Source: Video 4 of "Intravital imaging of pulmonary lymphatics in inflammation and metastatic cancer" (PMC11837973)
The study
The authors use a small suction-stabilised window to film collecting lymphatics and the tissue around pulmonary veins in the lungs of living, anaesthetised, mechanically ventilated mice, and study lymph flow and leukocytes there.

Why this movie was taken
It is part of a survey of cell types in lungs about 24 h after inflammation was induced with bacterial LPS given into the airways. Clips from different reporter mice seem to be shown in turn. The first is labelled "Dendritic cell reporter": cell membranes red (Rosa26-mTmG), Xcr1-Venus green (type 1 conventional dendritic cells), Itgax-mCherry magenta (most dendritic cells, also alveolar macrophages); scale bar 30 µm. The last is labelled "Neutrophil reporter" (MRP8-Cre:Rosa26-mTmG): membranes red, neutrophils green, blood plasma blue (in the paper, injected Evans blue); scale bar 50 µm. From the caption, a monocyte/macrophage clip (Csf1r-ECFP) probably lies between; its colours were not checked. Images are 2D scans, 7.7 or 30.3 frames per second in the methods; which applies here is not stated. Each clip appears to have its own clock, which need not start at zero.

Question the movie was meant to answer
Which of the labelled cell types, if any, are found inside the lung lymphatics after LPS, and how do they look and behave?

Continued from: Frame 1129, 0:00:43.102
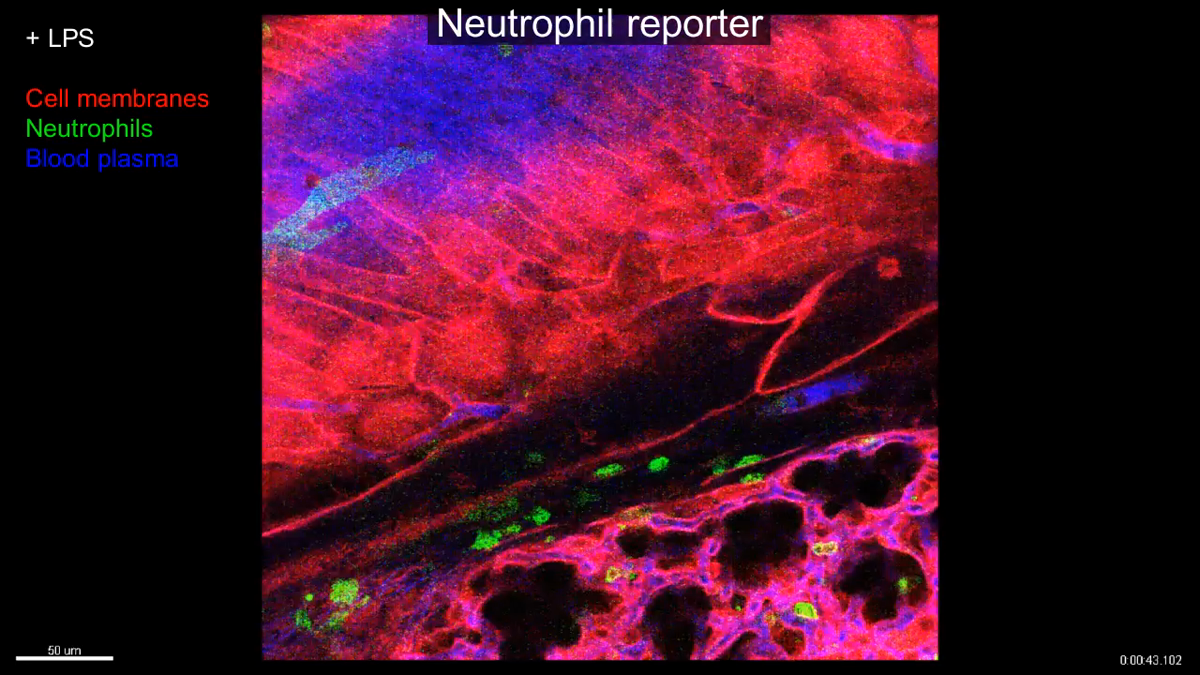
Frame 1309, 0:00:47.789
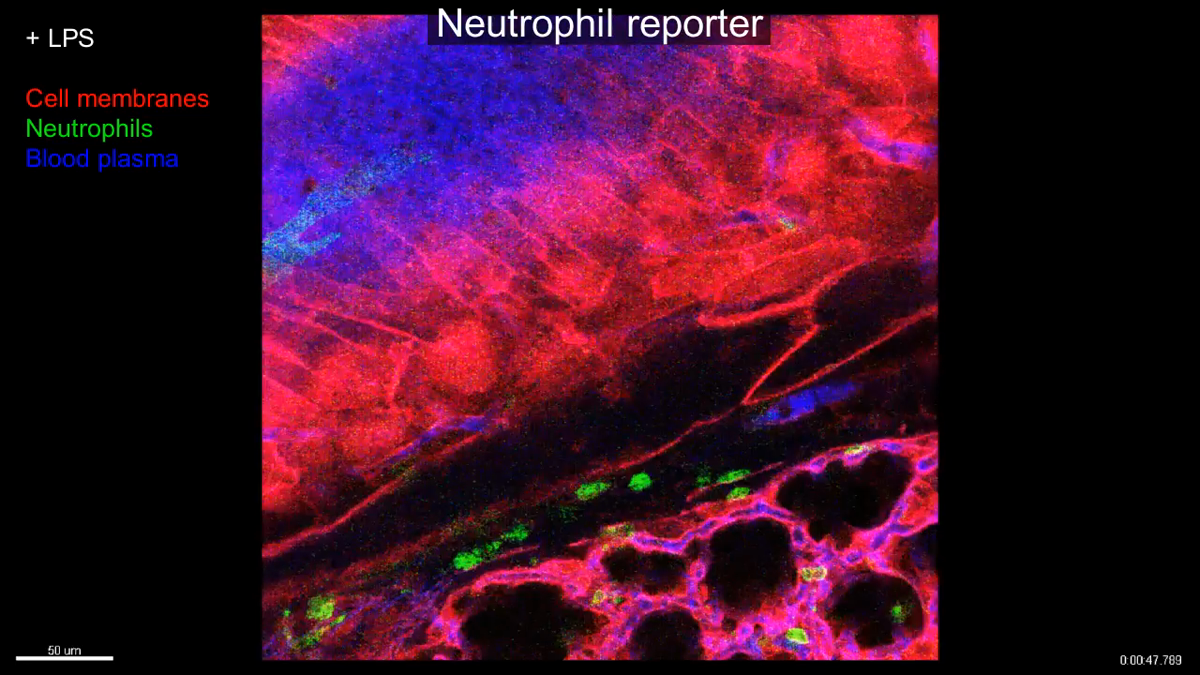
Lymph does carry neutrophils after LPS, but rarely here: one reporter-positive cell, about 10 µm across, travels up the lumen and through the valve, where the authors' label also places a neutrophil in lymph flow. It is probably the faint spot seen before, and is clear by 0:00:43.5.

Its path follows the valve. With the tips together it slips back about 25–30 µm relative to the alveoli by 0:00:43.75. As they part at 0:00:44.0 it shoots about 80 µm into the funnel, near 600 µm/s, and lies beyond the leaflets 0.13 s later. It then hardly advances until it nears the edge of view around 0:00:44.5. Lymph flow, not crawling, therefore carries it. A membrane-labelled leukocyte without the reporter follows in mid-lumen, so the lymph carries a mixed population.

The tips part about every 0.54 s, nine times here, by up to about 10 µm, and meet in between. That steady rhythm fits one opening per breath. In another clip from this study, an untreated lung's valve also opens and closes with ventilation and holds still with the ventilator off.

Interstitial neutrophils keep their spacing. The lymph-borne cell probably entered elsewhere; no neutrophil is seen crossing the wall.

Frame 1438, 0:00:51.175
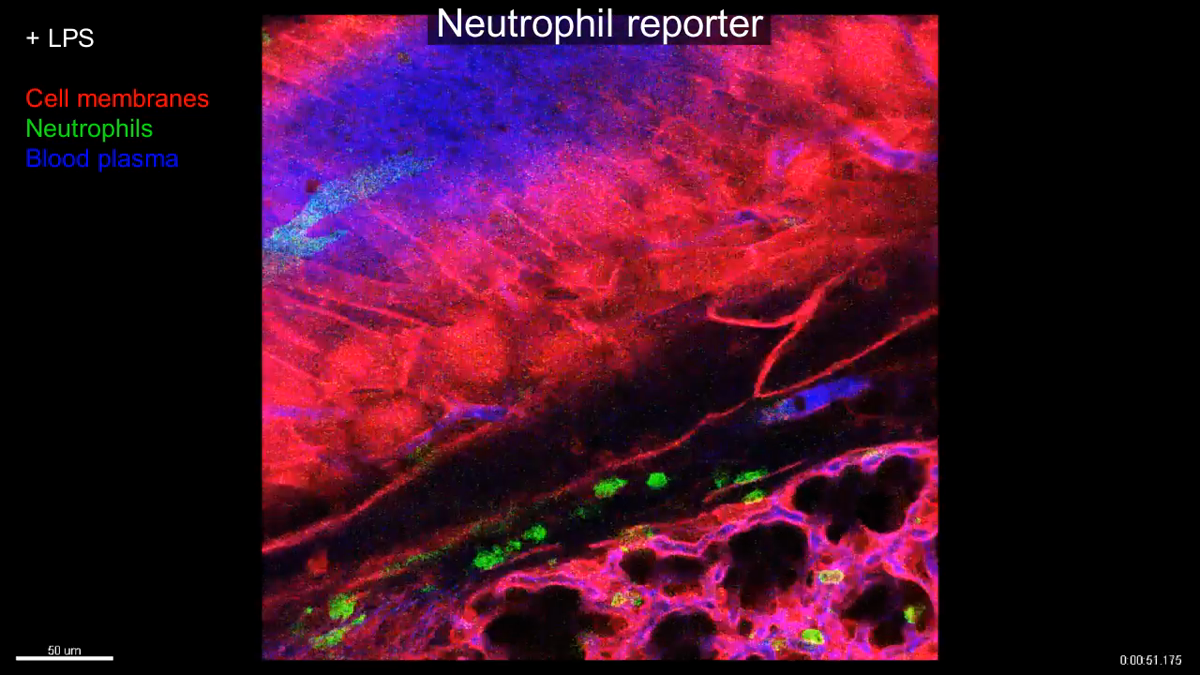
The lymphatic valve keeps opening once per breath, wide enough for leukocytes to pass. The leaflet tips part about every 0.5–0.6 s, near 0:00:48.4, 49.0, 49.5, 50.0, 50.5 and 51.05, by roughly 10–12 µm at their widest, and meet each time in between. Several membrane-labelled cells gather upstream around 0:00:49.5–0:00:50.0. By 0:00:50.5 one sits near the opening and another lies beyond it. If they are the same cells, they averaged at least 70–175 µm/s, as expected of lymph flow, and probably moved mainly during the brief openings. The tips are together again at the end, with a faint cell near the last downstream position, so forward flow may have slackened as the valve closed.

This rhythm favours real leaflet movement driven with breathing over an irregular focus shift, though depth is not recorded.

None of the lumen cells clearly carries the neutrophil reporter, so the lymph cargo here is mainly other leukocytes. Interstitial neutrophils move only with the unevenly stretching tissue. The dye-bright body beside the valve is about 55 µm long with a dark round gap, favouring a small blood vessel over a macrophage.

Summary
Lung collecting lymphatics carry leukocytes toward lymph nodes, and valves favour one-way flow. In the dendritic cell mouse, Xcr1-Venus and Itgax-mCherry cells arrive from 0:01:16 to 0:01:38 in pulses. Throughout, they surge on one stroke of a tissue swing that repeats about 1.7 times a second, then stall or slip back. They pass the narrow valve at up to about 500 µm/s, and the leaflet tips part at the same phase.

In a second mouse (0:03:22–0:03:58), a few Csf1r-eCFP cells swing to and fro in a wider lymphatic, with slow net drift, forward and at times back toward the valve. Others stay in the surrounding tissue.

In a third mouse (0:00:38–0:00:51), neutrophils gather beside the lymphatic, while its lymph carries mainly reporter-negative leukocytes. The leaflets part by about 10 µm every 0.54 s, 24 times in the clip, and leukocytes, including one neutrophil, cross when they do.

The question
The movie answers this largely with yes. Dendritic-lineage cells are clearly inside the lymphatic: a Venus cell with a long process and mCherry cells at 0:01:34.304, and a rounded mCherry cell upstream at 0:01:37.429. mCherry alone could also mark macrophages. Csf1r-eCFP monocyte/macrophage-lineage cells are clear near 0:03:27: one is ruffled, and a compact one lingers beyond the valve. One neutrophil, marked by the authors, is carried through the valve from about 0:00:43.5 to 0:00:44.5; at 0:00:51.175 the clear neutrophils lie outside. The lumen cells mostly move with flow, far faster than crawling. Without an untreated clip, the movie cannot show that LPS caused their entry, and no cell is seen crossing the wall.

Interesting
First, lymph surges and valve opening keep time with the breathing swing. I am confident of the timing, less of the cause. In another clip from this study, an untreated lung's valve stops moving when the ventilator is off, yet lymph in an LPS-treated lung keeps flowing. Ventilation may therefore time the pulses while extra lymph from inflammation supplies much of the drive. Changing ventilator rate and tissue fluid load separately, while tracking beads in lymph, would test it.

Second, neutrophils crowd the dye-poor band beside the lymphatic, yet only one is clearly seen in lymph. Neutrophil entry may be restricted, or simply rare or delayed. Confidence is moderate for the contrast, low for the cause. Longer 3D imaging with a lymphatic endothelial marker, plus photoconversion of the interstitial neutrophils, would help.

Third, near 0:01:24 a Venus cell keeps an elongated partner close through a fast surge, and still touches it later. The partner's weak Itgax-mCherry suggests another dendritic-lineage cell rather than a lymphocyte. Dendritic cells might travel as bound groups, but confidence is low because an mCherry pair separated under flow. Fast 3D imaging with a T cell reporter and adhesion blockade would test it.

